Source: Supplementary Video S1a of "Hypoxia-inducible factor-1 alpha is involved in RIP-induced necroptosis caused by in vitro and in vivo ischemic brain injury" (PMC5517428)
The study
The authors use the mouse hippocampal neuronal cell line HT-22 and a mouse stroke model to study cell death in ischemic brain injury. In culture, ischemia is mimicked by oxygen-glucose deprivation (OGD: glucose-free medium in 95% N2 and 5% CO2), followed by a return to normal medium and oxygen.

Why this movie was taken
It is the untreated control for the OGD phase, used when choosing the OGD exposure time; a companion movie shows cells under OGD for 16 h. Here HT-22 cells stay in normal DMEM, without OGD. Imaging is label-free digital holographic microscopy (HoloMonitor M4, 633 nm laser), shown as one tilted 3D view of a single field. There are no fluorescent markers: colour follows the printed scale from black (0.45 µm) through red to yellow (4.01 µm), representing cell height/thickness. The printed scale bar spans 215.5 µm; perspective makes far cells look smaller. Methods give 20-min intervals; the file has 48 frames, so probably about 16 h, but no clock is printed.

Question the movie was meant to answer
How do the number, shape, arrangement and attachment of HT-22 cells behave over time in normal culture conditions?

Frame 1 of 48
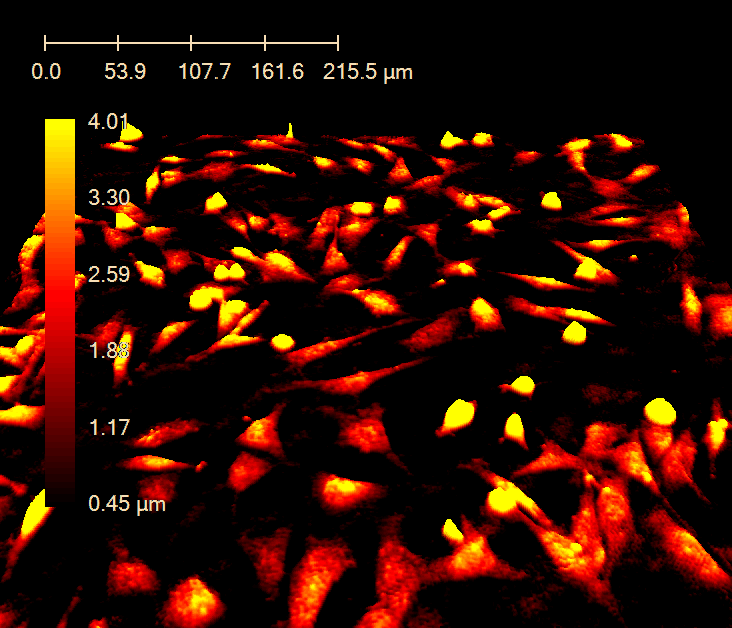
HT-22 cells are an immortalized mouse hippocampal line that still divides, so this culture is a population of crawling, cycling cells rather than a wired neuronal network. Each cell normally holds itself flat by gripping the dish through integrin adhesions tied to actin, and glucose and oxygen supply the ATP for that grip, for movement and for growth. Here both remain available, so the film sets the baseline for attachment, shape and number against which deprivation will be judged.

At the start most cells are attached and spread: many are spindle-shaped or polygonal, thickest around the cell body, where the nucleus probably lies, and drawn out into thin processes, some reaching neighbours. The layer is subconfluent, with open ground left for migration and division, although lamellae thinner than about 0.45 µm would be invisible there.

Scattered among them are compact cells at or above the 4 µm ceiling of the height scale. Some still carry short tails, so they are probably retracting or not yet fully spread; smoothly rounded ones may be in mitosis, and one touching pair could be new daughters. Dying or loosely attached cells would also look tall and round, and only their later behaviour, dividing and respreading or shrinking and detaching, can separate these possibilities.

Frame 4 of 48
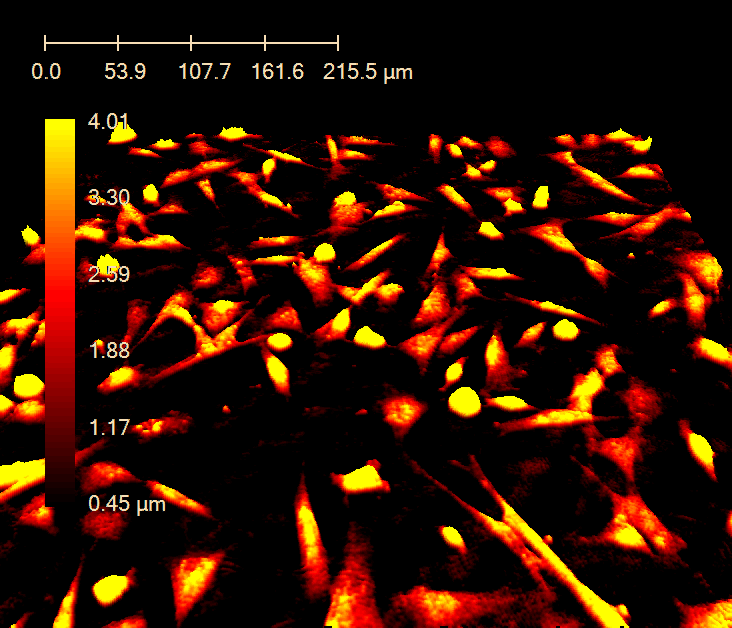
The culture is remodelling quickly while staying largely attached, as expected of motile cells with the ATP to keep rebuilding actin and adhesions. In the crowded group in the near right part of the field, neighbours that were pressed together pull apart, leaving open ground bridged by thin processes. Probably their fronts crawl outward while actomyosin retracts the rear and the last contacts stretch. Nearby, a cell has drawn out into a long, thick spindle and held that shape.

Division now has better support: near mid-field, a smooth round cell was replaced in place by a touching pair, which by now are probably the two compact cells moving apart. A second cell, tailed at the start, lost its tails and has stayed round, so it is probably in mitosis, though injury is not excluded. A few other compact cells have barely changed; such persistence suggests poor spreading or arrest rather than ordinary, brief mitosis. No wave of detachment is visible.

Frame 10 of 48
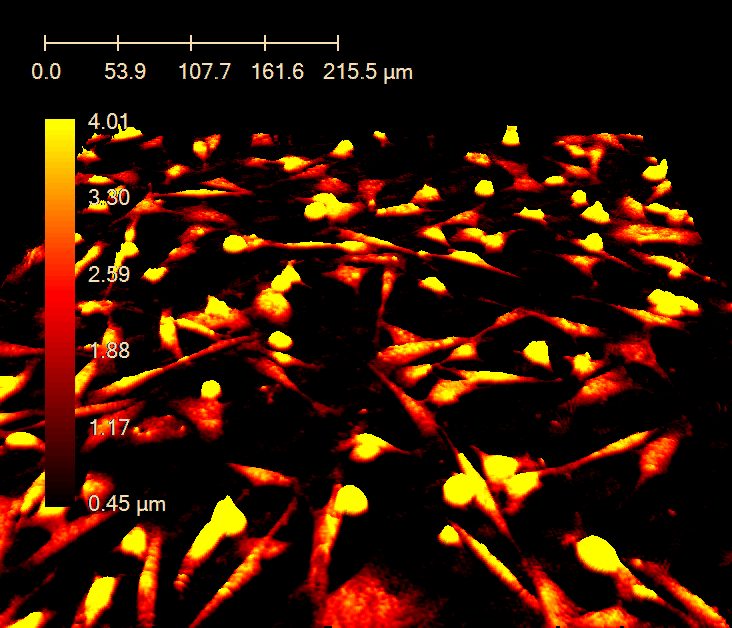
The culture is cycling as well as crawling, and the ambiguity of the tall, round cells is now partly resolved. The large rounded cell right of mid-field becomes a touching pair within one frame, then gives way to thick, spreading cells about two frames later. Left of mid-field, a spindle rounds up, becomes a pair in the next frame and flattens again over the following two or three; near the front, a compact cell probably does the same. At roughly 20 minutes per frame, this fits mitosis. In other adherent cells, mitotic kinases weaken integrin adhesions and stiffen the actomyosin cortex, a contractile ring splits the cell, and the daughters rebuild adhesions.

Two small compact cells, one left of mid-field and one near the front, stay almost in place, too long for ordinary mitosis; they are probably poorly spread, arrested or injured. Spindles keep exchanging neighbours, and new tall cells near the front remain unexplained. There is no general detachment.

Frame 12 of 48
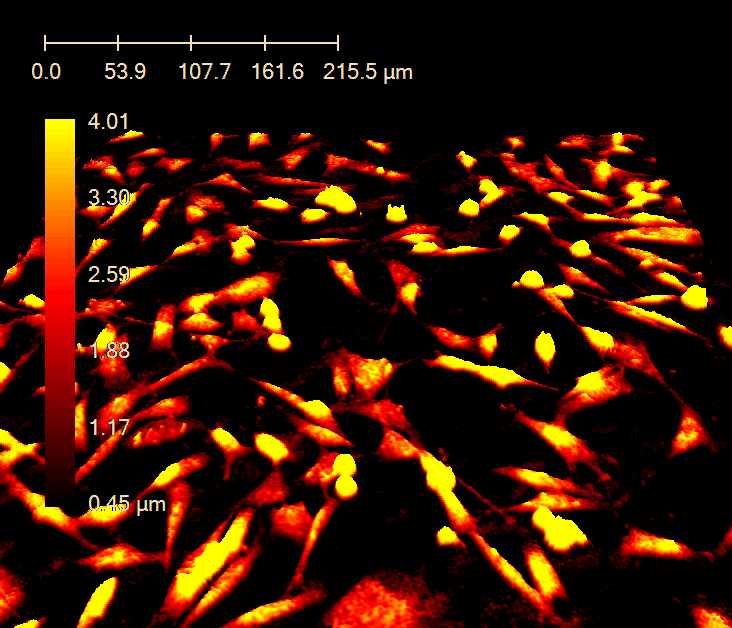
The culture completes another probable division while its interphase cells keep rearranging. Near the front, the tall round cell beside a spindle stays rounded for one more frame, then becomes two touching, similarly sized round cells. That even split fits cytokinesis, and the daughters have not yet respread. To its right, a cluster of three tall cells gives way to elongated, attached shapes, so at least some of its members are probably regaining adhesion. Another large round cell nearby becomes a thick, lobed mass, possibly a second division, though the outline does not separate two cells.

In mid-field, spindles shift and broaden into polygonal cells touching around an open space, probably by lamellipodial spreading and brief contacts; exact identities are uncertain at this frame rate. A broad, low cell at the front barely moves, showing that motility varies between cells. The two small compact cells persist in place, still attached but unspread, which again argues against ordinary mitosis.

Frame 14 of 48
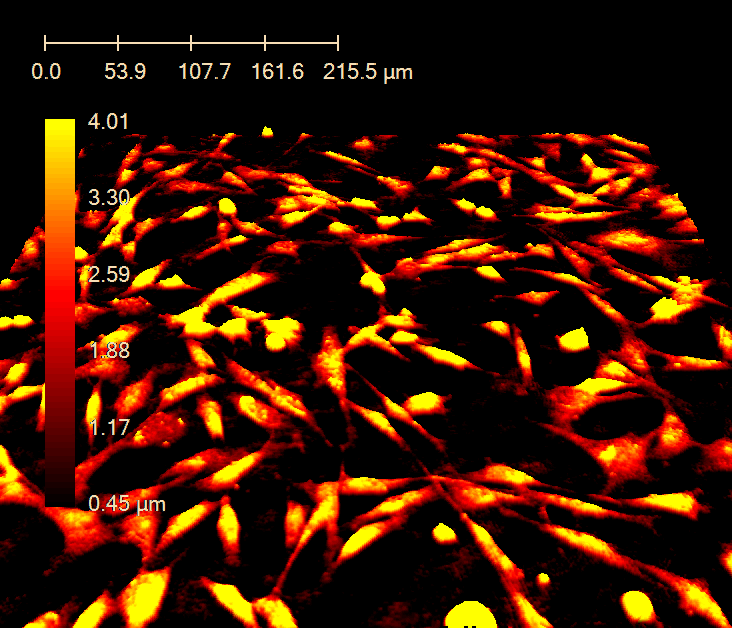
The culture moves back toward the attached, spread state, as cells leaving division should. Near the front, the even pair of round cells is replaced within one frame by two thick, elongated cells side by side, and similar spindles remain there one frame later. These are probably the daughters rebuilding integrin adhesions and polarizing their actin, which strengthens the cytokinesis reading. The lobed mass to their right also gives way to attached spindles, so detachment is unlikely, but whether it divided stays open. Many cells now look longer, with processes crossing and touching, while the two small compact cells still persist.

The broad, low cell at the front, earlier described as barely moving, disappears between the last two frames, and a very tall round cell appears beside its former place. It may have rounded for mitosis or detached, or the round cell may be another arriving. Right of mid-field, a short spindle becomes compact and stays so, possibly entering mitosis.

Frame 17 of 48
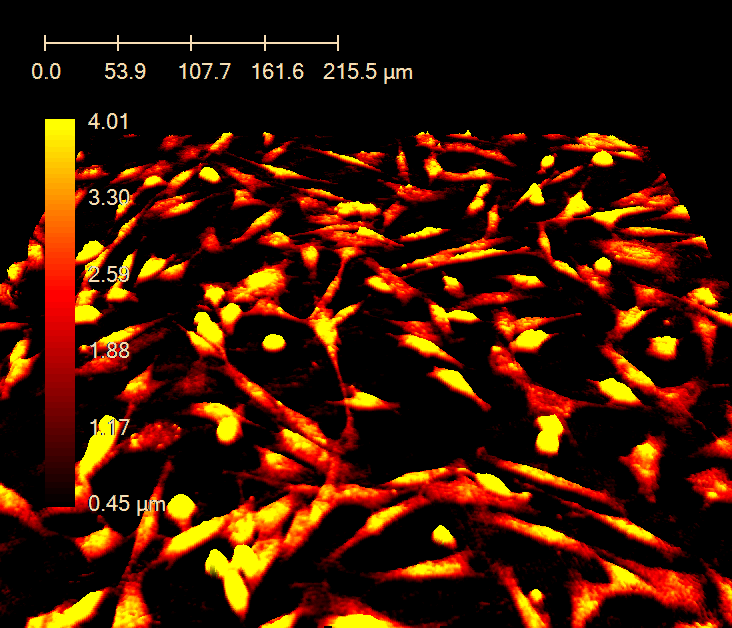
The culture carries at least one more cell through a probable mitosis while its interphase cells keep crawling. In the right half of the field, a thick compact cell becomes a large, smooth round one in the next frame and a touching pair one frame later, the order expected for mitotic rounding and then cytokinesis. Left of mid-field, another rounded cell becomes two-lobed, and near the front left a round cell gives way to a crowded, lobed cluster. Both may be dividing, but neighbours press too close for certainty.

Nearby, spindles leave the central ground, widening a gap edged by bodies and thin processes that still reach neighbours, probably as actomyosin retracts rears while some contacts hold. Their departure leaves the small compact cell left of mid-field standing alone in an opening. It has kept almost the same place and size since the start, more than 5 h, so it is not a newly rounded cell; arrest, injury or a long-stalled mitosis are likelier than ordinary mitosis. The other small compact cell, near the front, also persists. Rounding remains scattered, without general detachment.

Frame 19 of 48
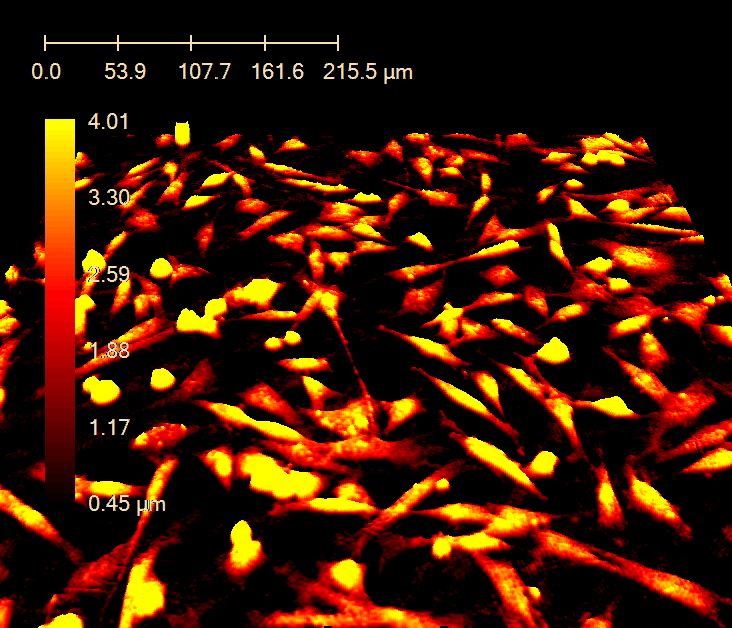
The small compact cell in the left mid-field opening changes at last. In the first of these frames it is still whole, with a second round cell of similar size newly beside it; in the current frame two smaller bodies lie there, together about as large in tall area as the compact cell alone, while a low, thick cell lies near where the newcomer stood. One cell replaced by two halves would fit a mitosis that completed only after nearly 6 h of rounding, or a dying cell breaking up. A swap with the newcomer is also possible, so this is weaker evidence for division than the brief round-to-pair sequences.

Left of mid-field, the two-lobed cell gives way to thick, attached spindles, and a round cell nearer the front lowers and spreads. Both have probably regained their grip, though this does not prove the first one divided. In the crowded front-left group, long spindles and processes withdraw, clearing ground, while neighbours gather into a tall, lobed mass; contraction, crowding or division could each explain it.

Several other cells have newly rounded, left and right of mid-field, and may be entering mitosis. A low, granular cell hardly moves beside these changes, again showing uneven motility.

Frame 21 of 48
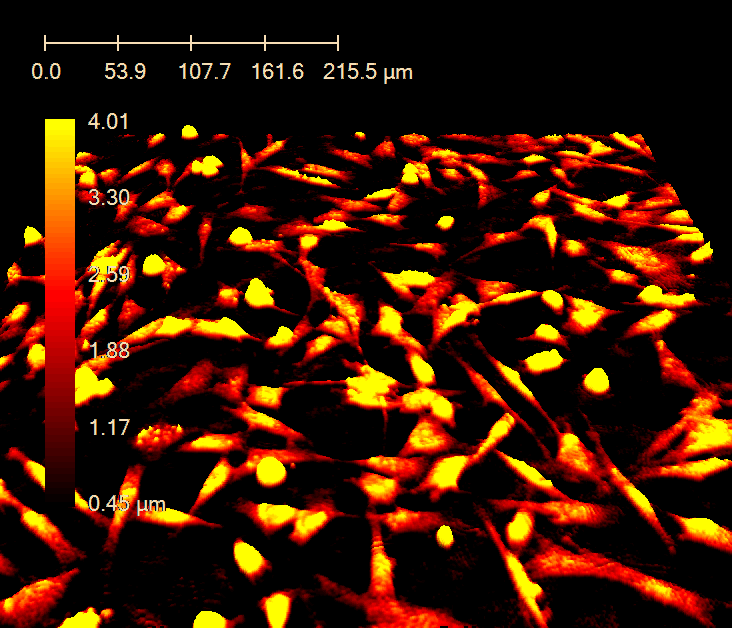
The interphase cells tug the layer into a new arrangement while a few others stay rounded. In the centre, the long process between two groups is lost by the current frame. Where broad, low cells had lain below it, a tall, ragged mass now stands beside newly open ground, with thin strands still reaching outward. Actomyosin contraction has probably pulled those cells together faster than all their adhesions released, though its jagged outline hides whether several cells overlap.

The crowded front-left mass resolves into separate attached cells and one smooth round cell, favouring crowding, with that cell perhaps entering mitosis. Left of mid-field, adjoining tall lobes flatten into spindles lying end to end, so their grip is returning, while the two half-sized bodies from the former compact cell appear to draw into contact. Right of mid-field, the large round cell elongates into a single thick body; no pair appears, so it is probably regaining grip rather than clearly dividing. A second compact cell near it is now smooth and round.

Near the front, a small compact cell stays put while its neighbouring spindle moves away, so it remains unspread even with free ground.

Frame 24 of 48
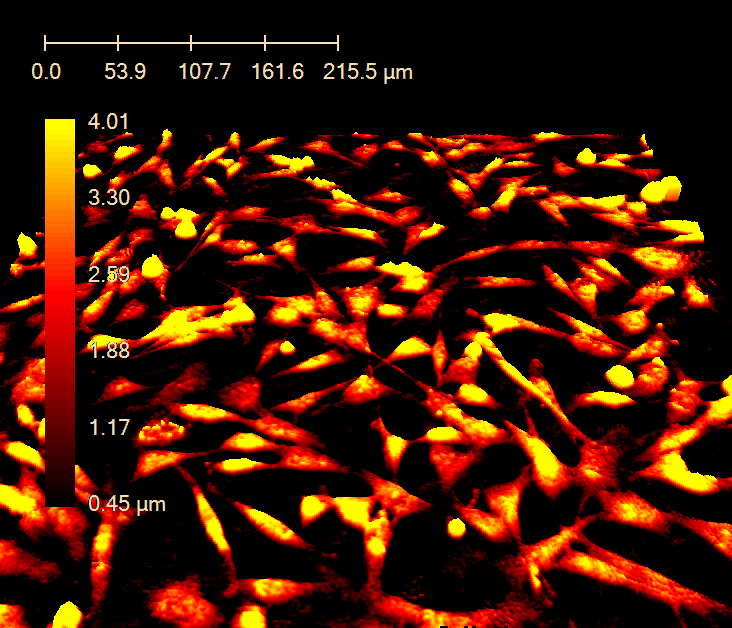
The culture carries two more cells through probable divisions, and their daughters regain grip quickly. The smooth round cell left by the crowded front-left group, flagged as perhaps mitotic, becomes an even touching pair in one frame, then gives way to broad, low cells in the next, as expected when daughters rebuild integrin adhesions. In the central clearing, a tall teardrop-shaped cell rounds up fully, then is replaced by two smaller cells close together. One already tapers into processes, so its adhesions and actin are probably polarizing.

The ragged central mass was transient: it gives way within one frame to lower, elongated cells joined by thin strands, so contraction or overlap there did not lead to lasting detachment. Toward the front, cells now link through broad lamellae and processes around open spaces.

Left of mid-field, where the long-lived compact cell split, one small tall body remains with a low, tapered one attached. A spreading daughter beside a stalled sister would look like this, though a single cell with a tail could too. The round cell right of mid-field stays round in all four frames, so delayed mitosis or poor adhesion remains possible. The small compact cell near the front also persists unspread.

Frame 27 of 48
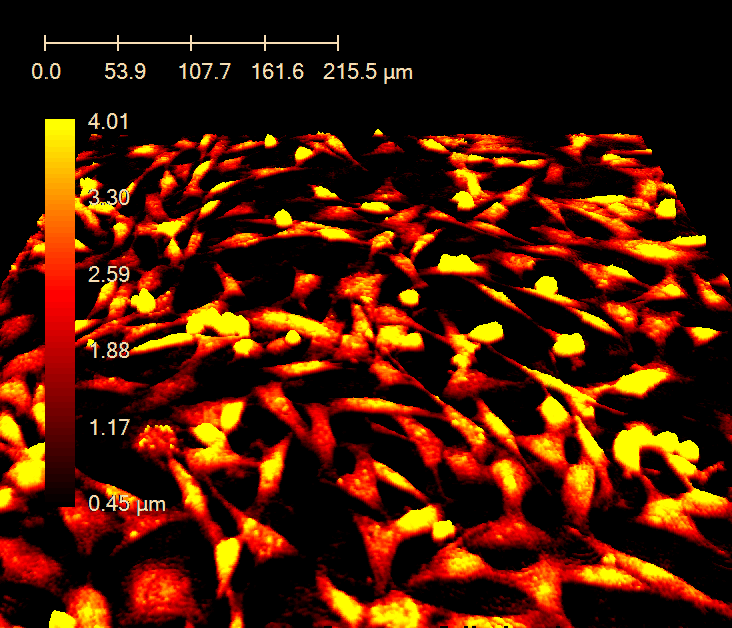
The round cell right of mid-field, left open between delayed mitosis and poor adhesion, regains its grip: it turns lobed in one frame, then compact, and now tapers at both ends like an attached spindle. Rounding was therefore reversible, though the frames do not show whether it divided. Nearer the front, a round cell lasting one frame gives way to two thick, tapered cells, probably daughters or a daughter and neighbour. In the central clearing, the paired cells are soon replaced by long, thick bodies, consistent with respreading.

Other cells are losing spread area. Several right of mid-field have become compact, perhaps for mitosis, and at the right edge tall cells gather into a lobed mass that opens into an arch. Neighbouring divisions, contraction or weakened adhesion could each explain it. Around them, polygonal cells and spindles still form a shifting, attached network. The small compact cell near the front persists unspread, and so does the smaller tall body left where the other compact cell split, with its low partner still beside it. Rounding is more frequent here, but it is not general detachment.

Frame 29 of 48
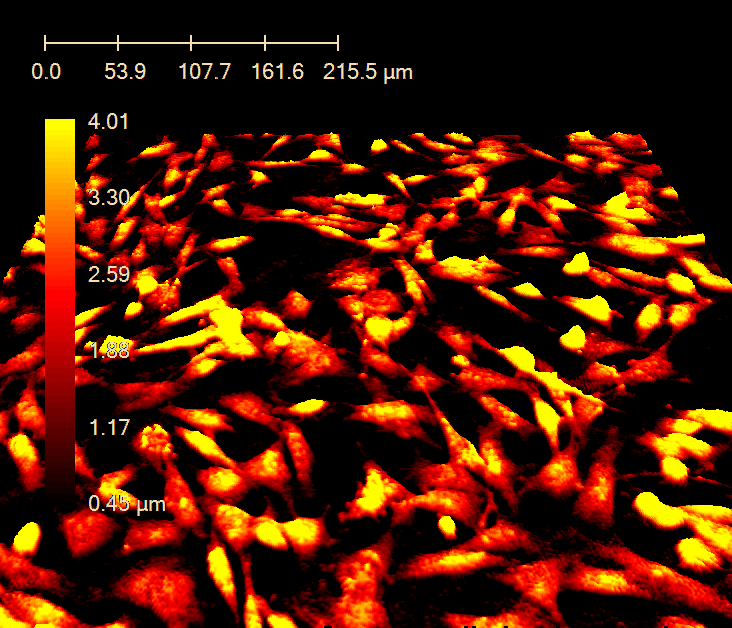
The right-edge cells are regaining their grip, so weakened adhesion now looks a poor explanation for the arched mass. It gives way to two tall bodies in one frame, then to several thick, elongated cells lying near each other. Contraction or neighbouring divisions could have formed the mass; either way, the cells are probably rebuilding adhesions and polarizing actin. Right of mid-field, several rounded cells become teardrop-shaped or tapered, making lasting loss of attachment less likely there.

Near the front, a cell beside the small compact one thickens and pulls into a tall body with a ragged margin, probably as actomyosin contraction outruns release of its adhesions. Farther left, spread cells are replaced within one frame by two tall, touching cells. They may be daughters, but no rounded parent was captured, so shortening or crowding is equally possible.

The small compact cell near the front still persists unspread. Left of mid-field, neighbours crowd against the half-sized tall body that remains from the split compact cell, which also stays compact, while the surrounding layer remains attached and mobile.

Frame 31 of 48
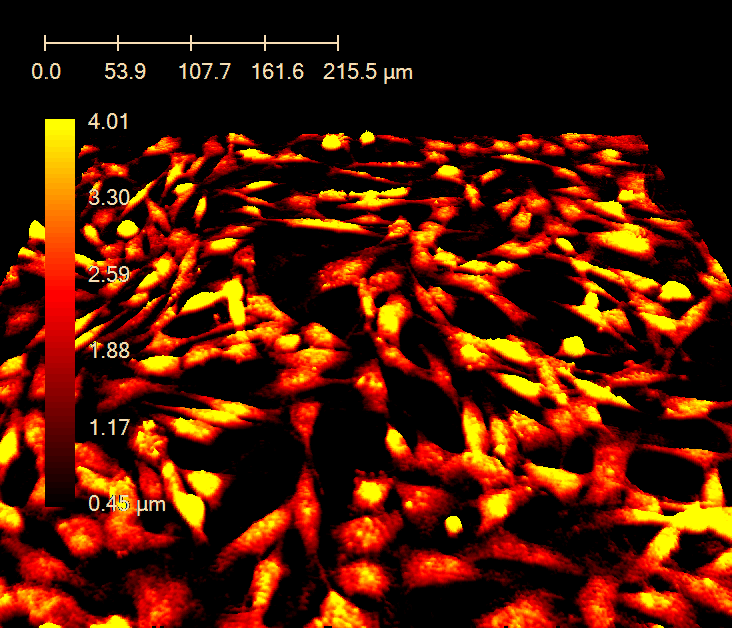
The interphase cells are pulling apart across the near middle of the field without losing the layer's grip. Bodies leave the central ground within one frame, and by the next, tapered cells reach across the gap and appear to meet end to end through a thin process. Probably actomyosin retracts the rears while new protrusions and surviving contacts keep the cells linked. The two tall touching cells near the front lengthen, then lower into spindles, so they recover spreading; their parentage stays unknown.

The ragged cell beside the small compact one recovers less. It shrinks to a tall core with a beaded fringe, fitting retraction fibres left at old adhesions, although membrane blebbing from injury is possible. At the extreme front, a large lobed mass lasts one frame before lower cells replace it, perhaps a division or brief crowding.

Right of mid-field, most tall cells give way to tapered, attached shapes, but one remains round. Left of mid-field, the half-sized compact body begins to lower and broaden at its site, about 4 h after the split, so it was probably alive and slow to regain grip. Only the compact cell near the front stays unspread, and there is still no general detachment.

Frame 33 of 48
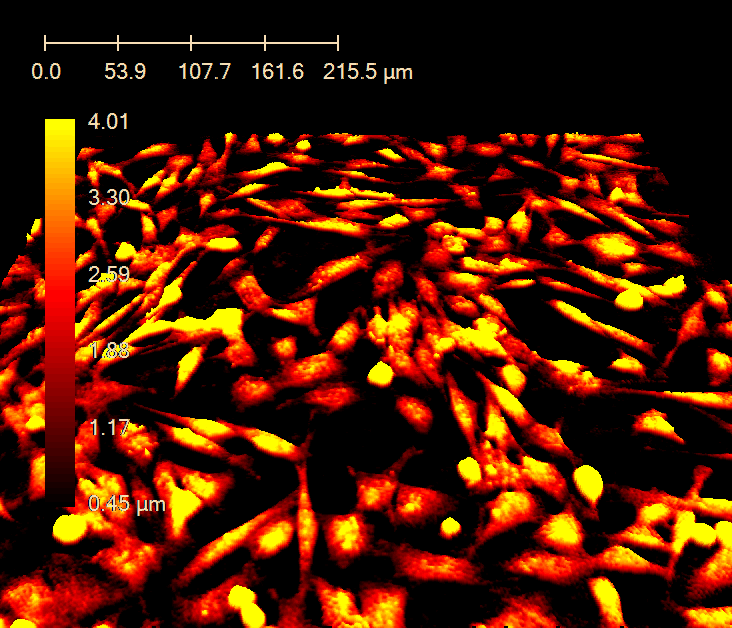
The culture keeps sending scattered cells into rounding, probably mostly for mitosis, while others recover their spread. Right of mid-field, a broad, low cell narrows into a funnel with a long tail, then becomes a tall teardrop with only a short tail. That order fits adhesions being released as the cortex contracts, either for mitosis or for rear retraction. In the centre, a low cell is replaced by a smooth, round one within one frame. At the front, a lobed mass becomes an even touching pair, probably daughters.

Left of mid-field, three tall round bodies, present for one frame, give way to a long thick attached shape, so rounding there was again brief. The ragged cell near the front lowers and broadens with a new process; that recovery favours retraction fibres over injury blebbing.

The thin link across the central gap persists, so that contact withstands nearby movement. The small compact cell near the front remains unspread.

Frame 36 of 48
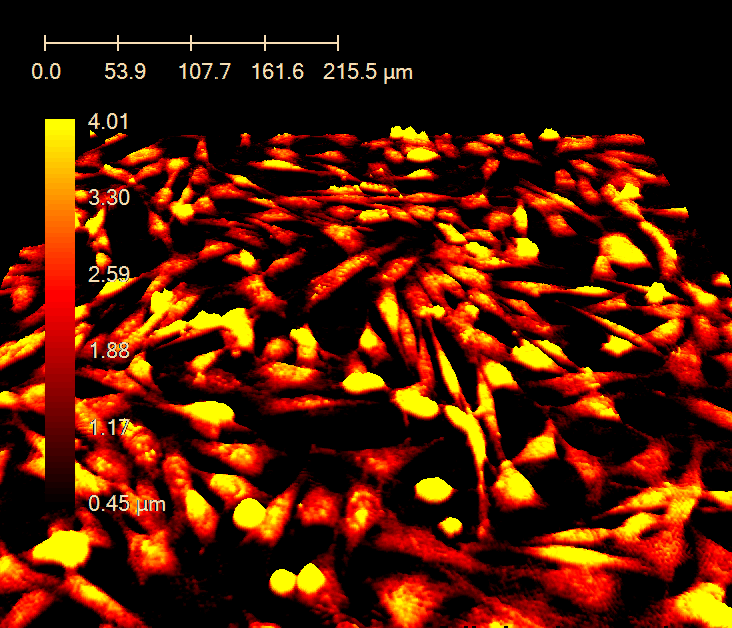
The culture passes several cells through probable division almost together, the clearest evidence yet that its scattered rounding is mostly mitotic. The smooth round cell in the centre stays round for one more frame, becomes a touching pair, then gives way to two thick, elongating cells. Left of mid-field, three other round cells are each replaced by a pair within one frame, and tall or lower attached cells then occupy their places. Near the front, another large round cell has just been replaced by two even, still-round cells, probably daughters not yet respread.

In the near right, interphase cells draw together into a tall, continuous strand, then thin into branching processes between spindles. Actomyosin tension is probably stretching cells whose end adhesions still hold. The earlier link across the central gap is lost as its spindle leaves, so that contact was temporary.

Beside the persistent small compact cell, a low polygonal cell gives way to a tall, smooth one, perhaps entering mitosis. The layer remains attached.

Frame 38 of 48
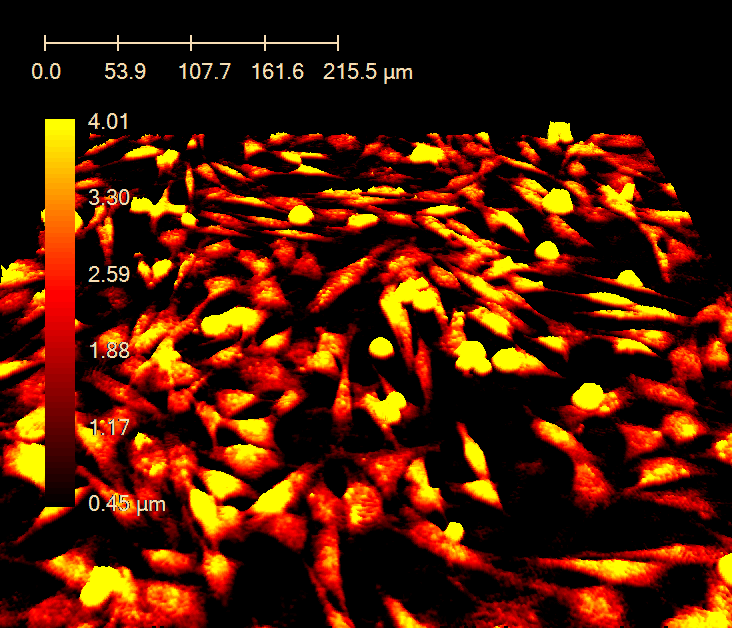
The cell that had rounded beside the small compact one now reads as mitotic: it becomes a touching pair in one frame, and a thick, tapered cell then occupies the site, probably a daughter rebuilding adhesions. Farther left, a round cell likewise becomes a pair, then two thick cells drawn out in different directions. The even front pair is replaced by lower, spread cells within one frame. Near the front left, a lobed cell first rounds, then becomes lobed again, perhaps beginning cytokinesis.

The stretched strand in the near right gives way: after one more frame its long process is gone, leaving two short, tapered cells almost end to end. Probably tension overcame an end adhesion and the processes retracted, while neighbours crawled off and widened the gap.

New rounding appears right of mid-field and in the centre, where cells stay round for two frames. The small compact cell persists unspread, and most cells remain attached.

